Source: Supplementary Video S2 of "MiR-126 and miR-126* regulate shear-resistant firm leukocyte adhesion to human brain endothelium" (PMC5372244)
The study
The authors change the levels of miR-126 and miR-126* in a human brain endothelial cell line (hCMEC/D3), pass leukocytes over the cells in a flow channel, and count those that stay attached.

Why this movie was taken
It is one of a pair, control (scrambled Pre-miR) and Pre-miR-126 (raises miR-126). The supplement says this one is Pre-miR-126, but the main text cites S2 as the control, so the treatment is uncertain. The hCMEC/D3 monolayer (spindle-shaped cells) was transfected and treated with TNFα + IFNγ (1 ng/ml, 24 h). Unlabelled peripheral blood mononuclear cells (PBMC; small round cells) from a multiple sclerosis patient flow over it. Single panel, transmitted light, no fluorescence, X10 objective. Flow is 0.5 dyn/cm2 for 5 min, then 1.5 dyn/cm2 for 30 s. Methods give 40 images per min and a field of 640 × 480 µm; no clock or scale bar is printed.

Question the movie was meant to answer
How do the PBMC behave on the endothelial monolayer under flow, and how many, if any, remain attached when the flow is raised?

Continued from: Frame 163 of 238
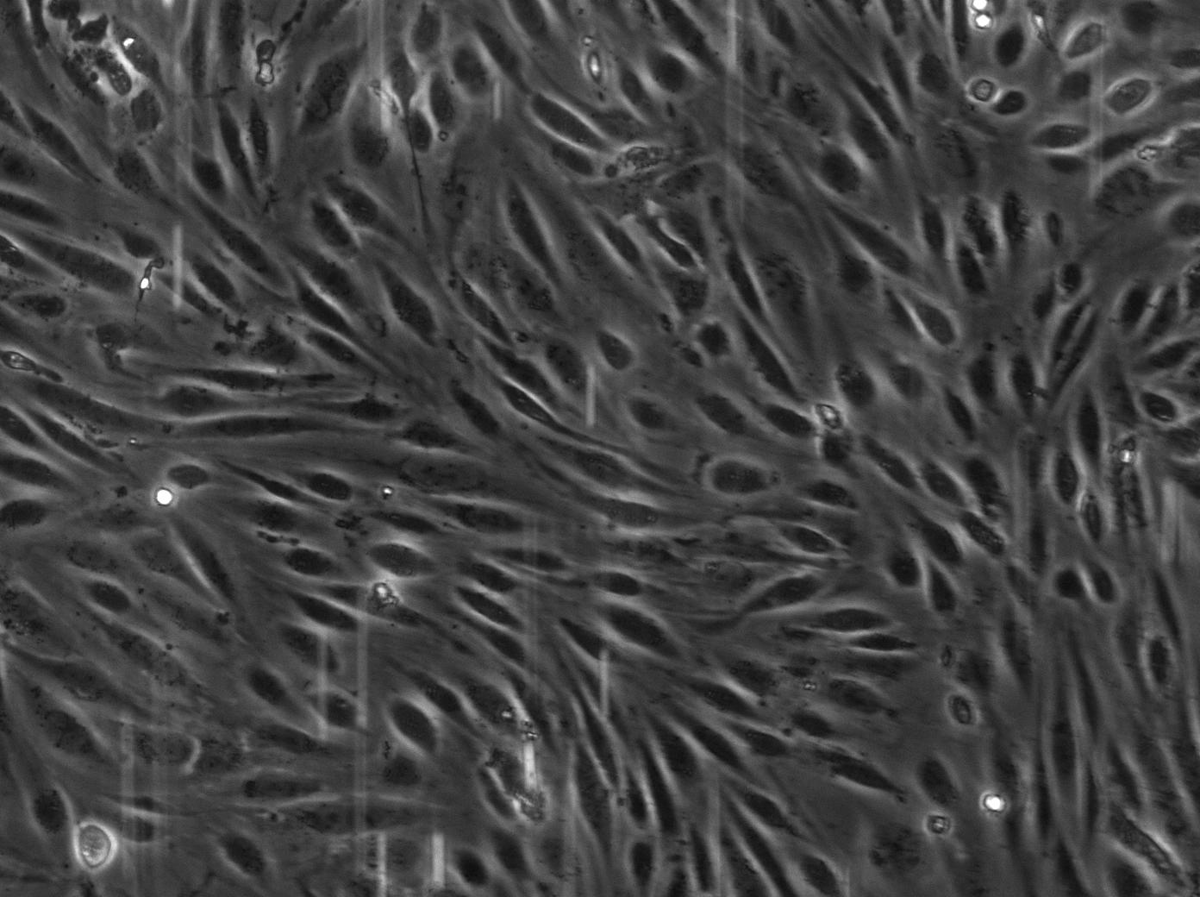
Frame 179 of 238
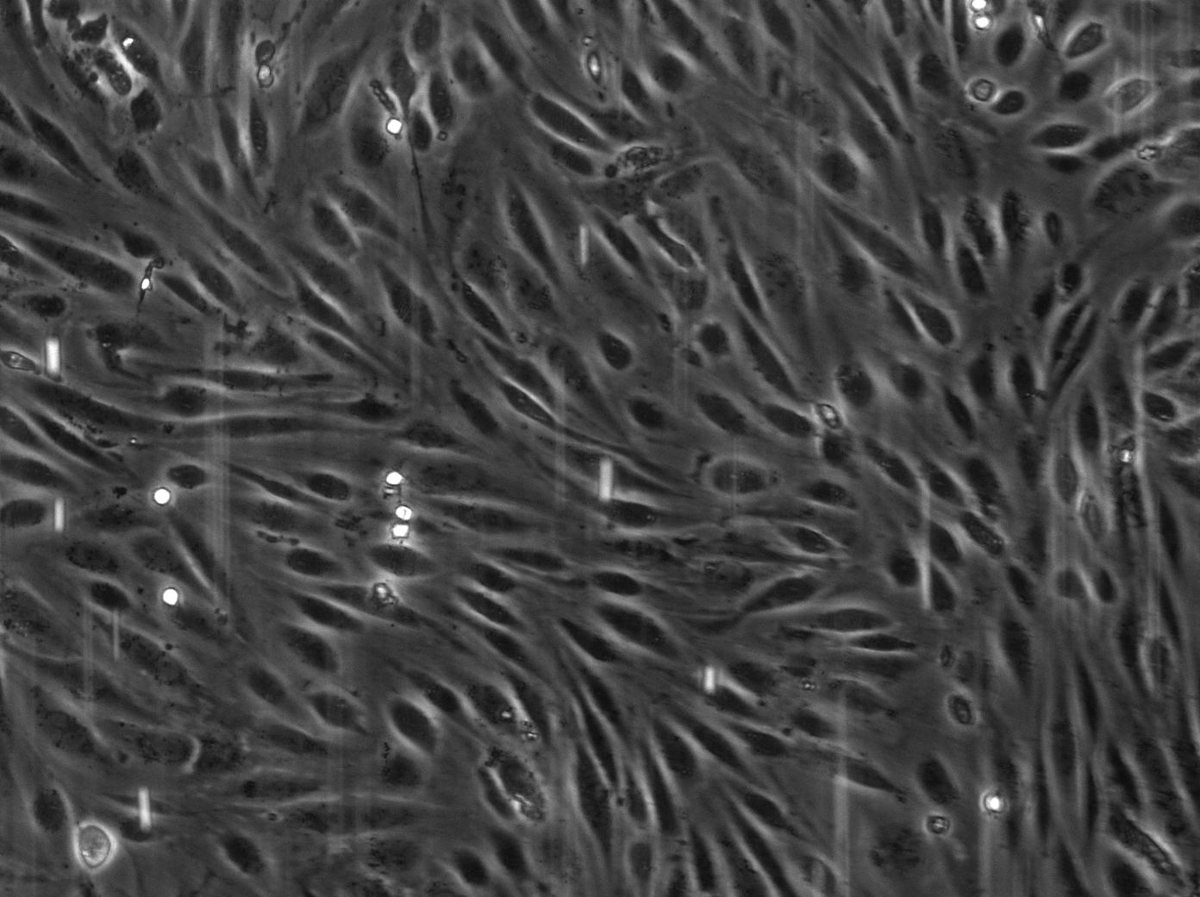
The cytokine-treated endothelium is now capturing PBMC more often, and its earlier captures are holding. Both the lower-right and left-hand cells keep their places, for about 66 and 51 s respectively, as does the upper-edge pair. Two more PBMC have arrested in roughly the last 21 s. One, about 55 µm from the left-hand cell, slid about 6 µm downstream in its first 7 s, most of it in the first 3 s, and then almost stopped, as expected if the first bonds yield before more integrins engage. The other sits beside a thin endothelial process toward the upper left and has held for about 16 s.

Three further bright cells have appeared almost in line with the flow within a single 1.5 s interval. They may have arrived as a clump, snagged one another, or caught on the small baseline body there; only persistence will show arrest.

The captures lie far from any visible gap, and the held cells remain round, with no spreading or crossing. Many PBMC still streak past, so adhesion remains selective. By the stated rate, shear has not yet risen.

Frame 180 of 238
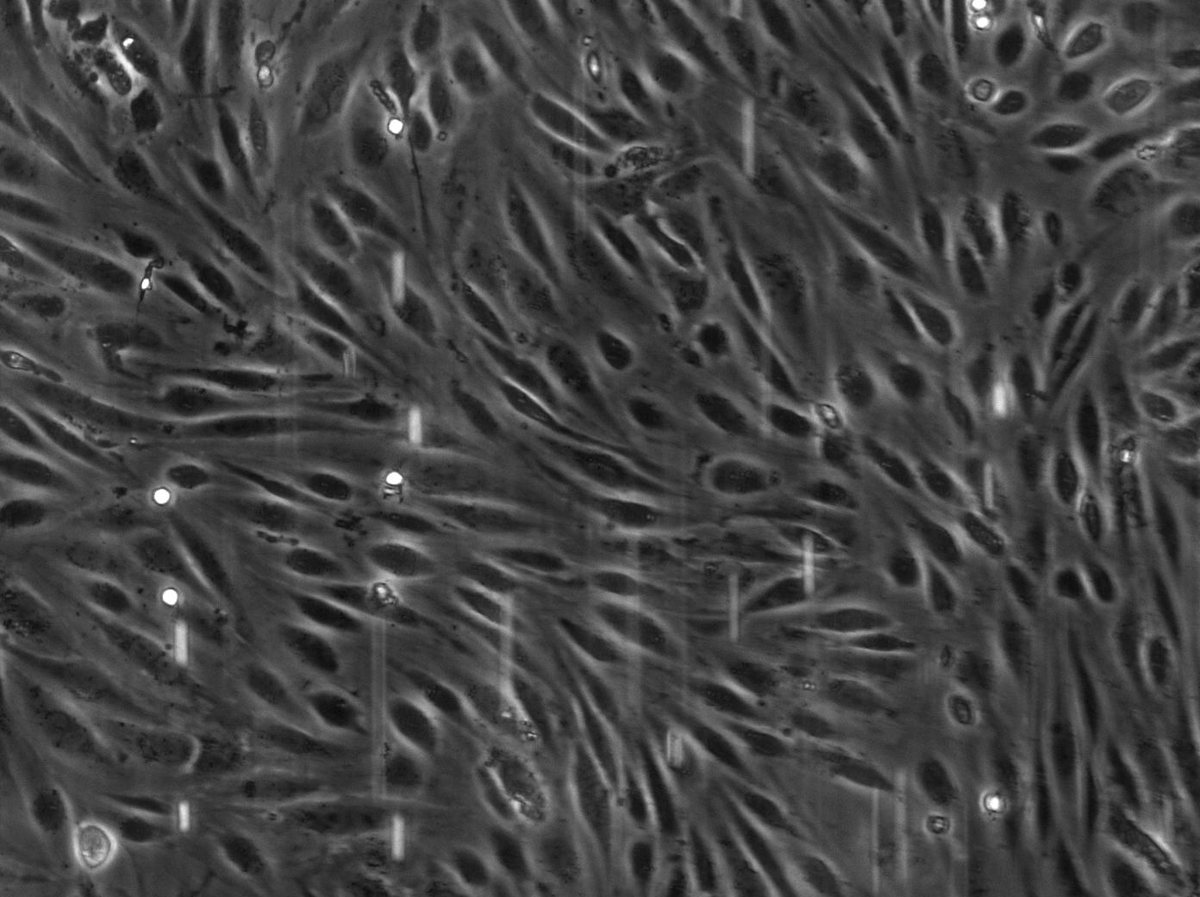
The endothelium lost two of its three newest candidates within about 1.5 s, while every capture I had judged stable held. The two PBMC that vanished sat close together in line with the flow. Each was only about 8-9 µm along the flow axis, whereas cells skimming the wall leave marks about twice that long, so these two had probably stopped for at least the exposure. They were likely held by a few short-lived bonds, perhaps through a selectin or unactivated α4β1 on VCAM-1, or by the cells beside them, and let go before integrins could secure them.

The third stays beside the small baseline body. That body may be physically snagging it, so this cell is weaker evidence for adhesion molecules on the endothelial surface, and it has not yet held for long.

The two left-hand cells, the upper-left and lower-right cells and the upper-edge pair keep their places as others streak past. That contrast suggests stronger, multi-bond attachment, still untested by the higher shear.

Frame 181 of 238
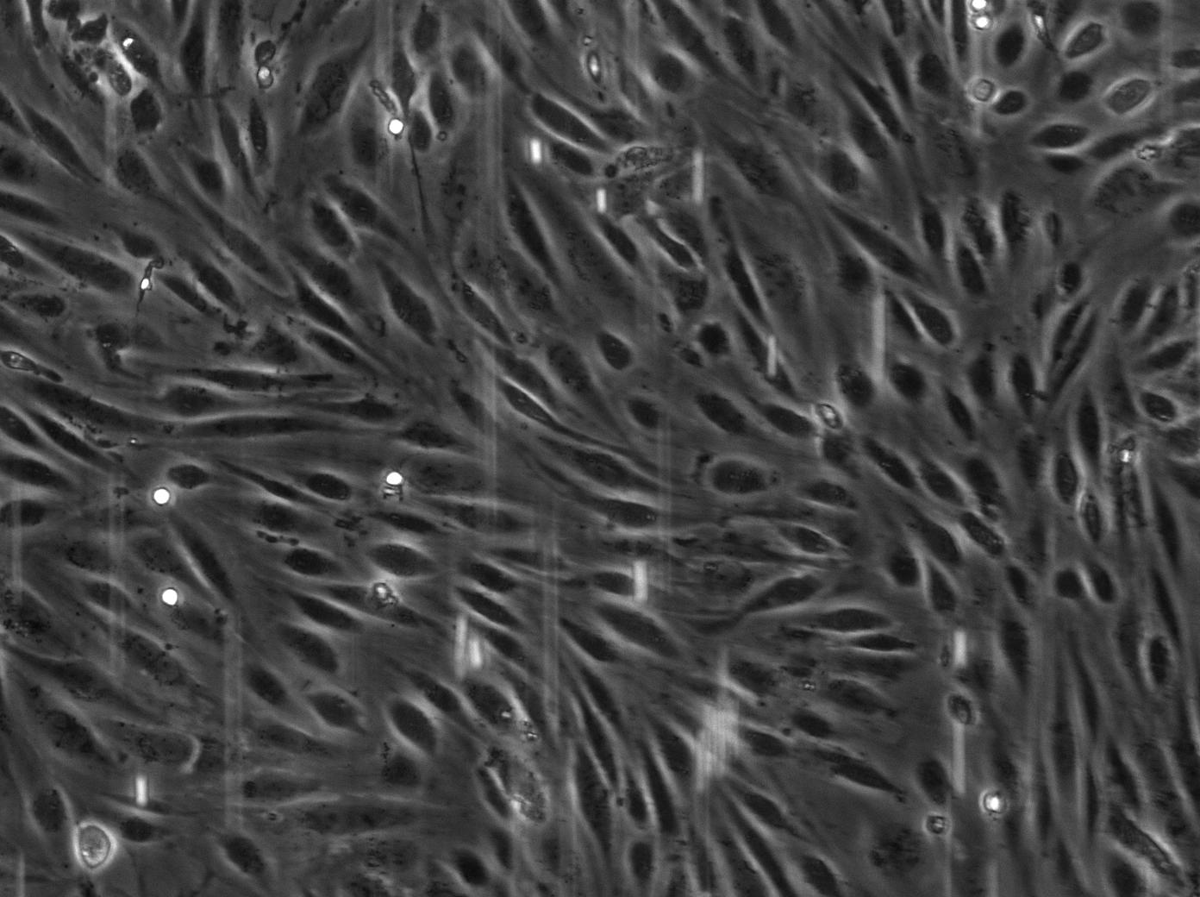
The endothelium keeps every PBMC it had stably captured, but gains no clear new one, as a probable clump of PBMC passes above it. Over the lower central spindle cells, a broad, striped smear about 30 µm wide and at least 60 µm long has appeared within 1.5 s. It is wider than any single-cell streak, and its parallel stripes suggest several cells moving together, perhaps stuck to one another. Its diffuse look may place it above the wall, out of reach of endothelial adhesion molecules. Such clumps make it more plausible that the upper-edge pair arrived together, so cell counts may overstate independent captures.

Two compact marks near the top, only about 13 µm long, are probably PBMC skimming the wall; tethering cannot be told from drag here. The cell beside the small baseline body has stayed another 1.5 s, still too briefly to call arrest. The monolayer stays closed, and by the stated rate the shear rise is still about 30 s away.

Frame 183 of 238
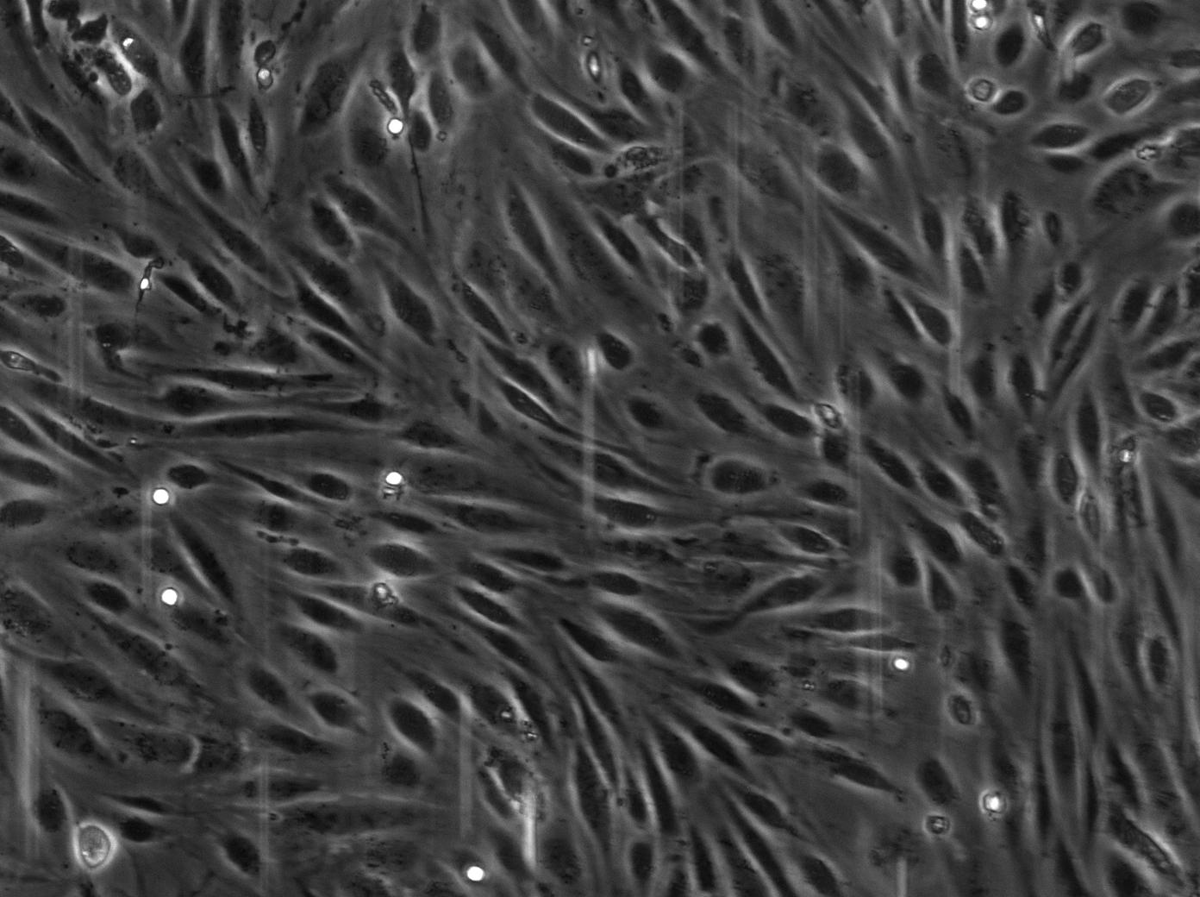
The endothelium keeps all its established captures over about 3 s and gains two more candidates, while the probable clump passed on within 1.5 s without leaving a cell behind. One new PBMC, on the endothelium at the lower edge, appeared in the first 1.5 s and is in the same place 1.5 s later. It is compact and not drawn out along the flow, so it has probably gone from free flow to a near stop, with no visible roll. The other, at the tip of a spindle cell toward the lower right, has only just appeared.

Between these, a bright, slightly elongated cell over the lower swirl came and went within one image interval, so compactness alone still does not show arrest. The new pair needs time for integrins to reinforce the first bonds.

The cell beside the small baseline body has now held for about 6 s, which makes simple passage unlikely, but snagging remains possible.

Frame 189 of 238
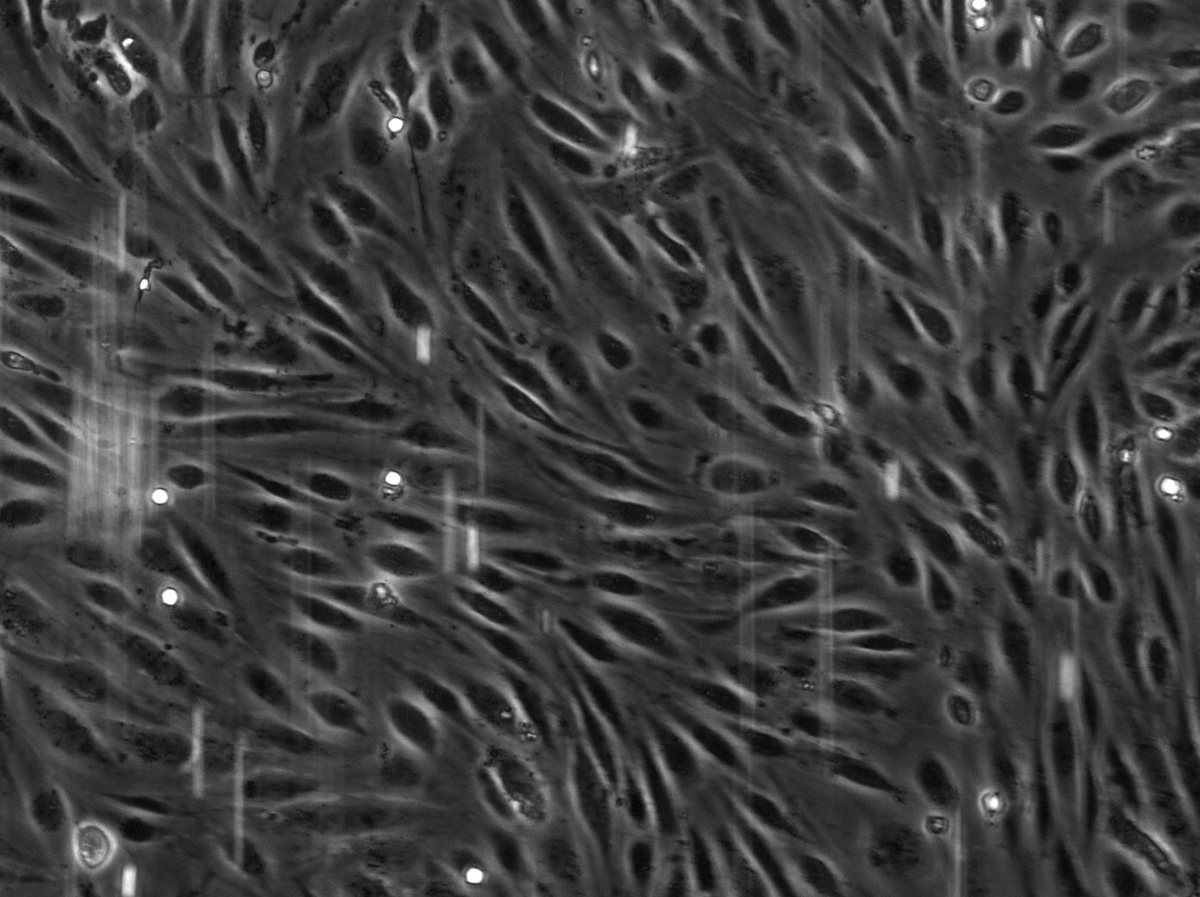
The endothelium has probably captured two more PBMC while losing one candidate. The cell at the spindle-cell tip was gone 1.5 s after the last frame. It had been round and unsmeared, so it had probably stopped, but on bonds too brief to recruit more integrins. On the right-hand endothelium, two bright PBMC then appeared together about 30 µm apart along the flow axis, and both have stayed for about 6 s. The upper one has slipped about 4 µm downstream, as if its first bonds are yielding before firmer adhesion. The lower one looks larger and less round, so it may be a doublet.

The lower-edge PBMC has now held for about 10 s and the cell beside the baseline body for about 15 s; both are probable arrests. All earlier captures remain, even as a broad striped smear, probably another PBMC clump, passes by the left-hand pair. No captured cell has visibly spread. By the stated rate, higher shear is about 18 s away.

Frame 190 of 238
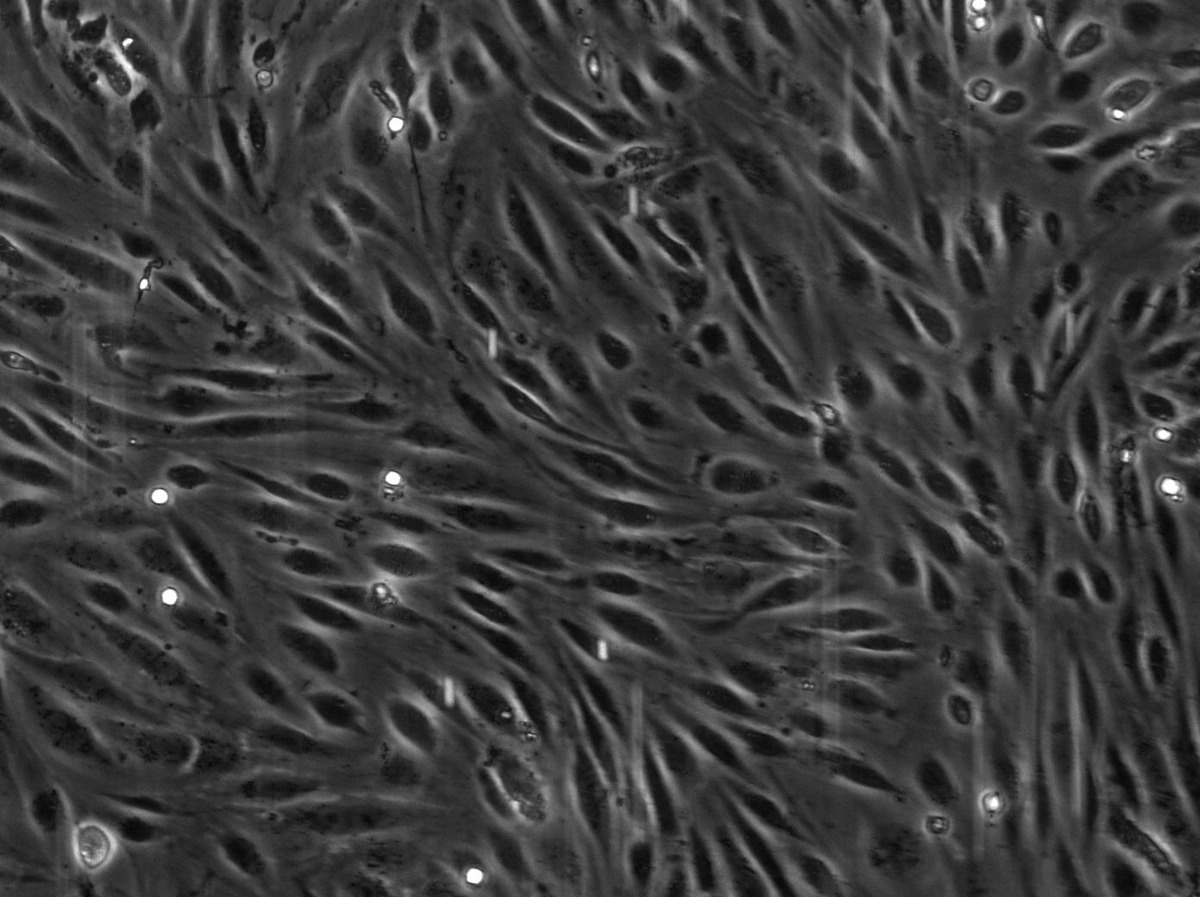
The endothelium keeps every established PBMC and gains one unproven candidate, while the probable clump moves on within about 1.5 s. The clump's broad smear has gone from beside the left-hand pair, leaving no cell behind and neither dislodging nor visibly shifting the two held there. That fits a clump carried above the wall, where its cells could not reach endothelial adhesion molecules.

The two right-hand PBMC have not moved over this interval, so the upper one's earlier slip has at least paused, perhaps because further integrin bonds now share the load. The lower-edge cell and the one beside the baseline body also hold.

The candidate is a compact PBMC newly seen at the edge of a rounded endothelial cell toward the upper right. It is nearly unsmeared, but similar cells have vanished by the next image. Several short marks elsewhere, about 10-15 µm long, are probably PBMC moving slowly along the wall, with or without brief tethers.

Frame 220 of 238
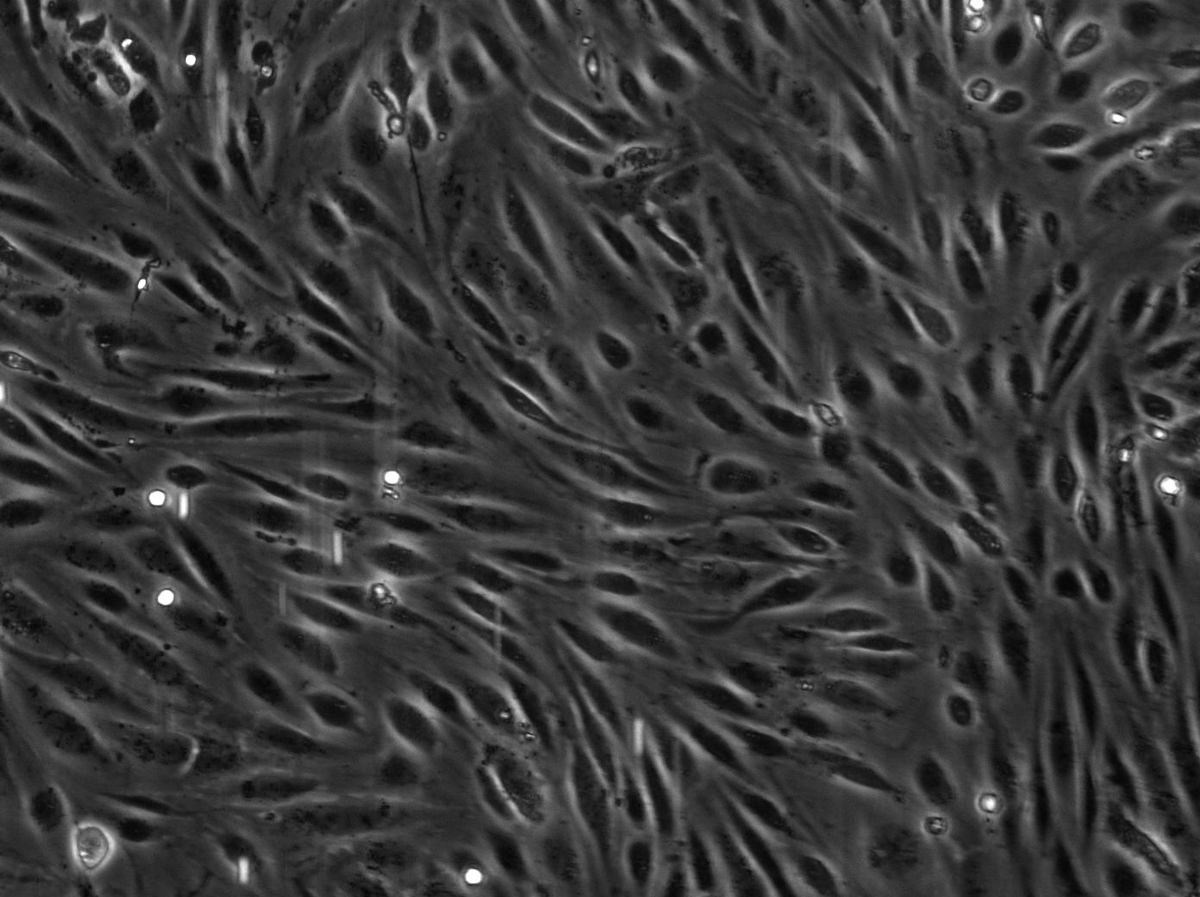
The endothelium keeps every established PBMC over about 45 s, but some of these cells are changing where they sit. The left-hand pair, lower-edge, upper-right and larger right-hand cells and the one beside the baseline body stay bright. The cell beside the thin endothelial process has not left: its bright core shrank over about ten images into a dim ring at the same spot. The upper right-hand cell, the lower-right cell and the lower of the upper-edge pair are dimming too. Other cells stay bright in the same images, so focus alone cannot explain it; flattening, early crossing or death could.

Held PBMC also briefly catch others. One came to rest beside the upper-right cell, slid about 10 µm downstream past it over some ten images, and left. Two appeared against the lower left-hand cell in a single image and were gone in the next. Another PBMC has settled near the upper-left granular cells, holding for about 9 s.

By the stated rate, shear should have risen, but many PBMC marks remain only 13-18 µm long. Earlier, near-wall cells could often be found again about 200 µm downstream one image later; now they seldom can, and the few matches lie some 330-480 µm on. With marks no longer than before, the images are probably further apart, so times here are nominal and this retention cannot be credited to higher shear.

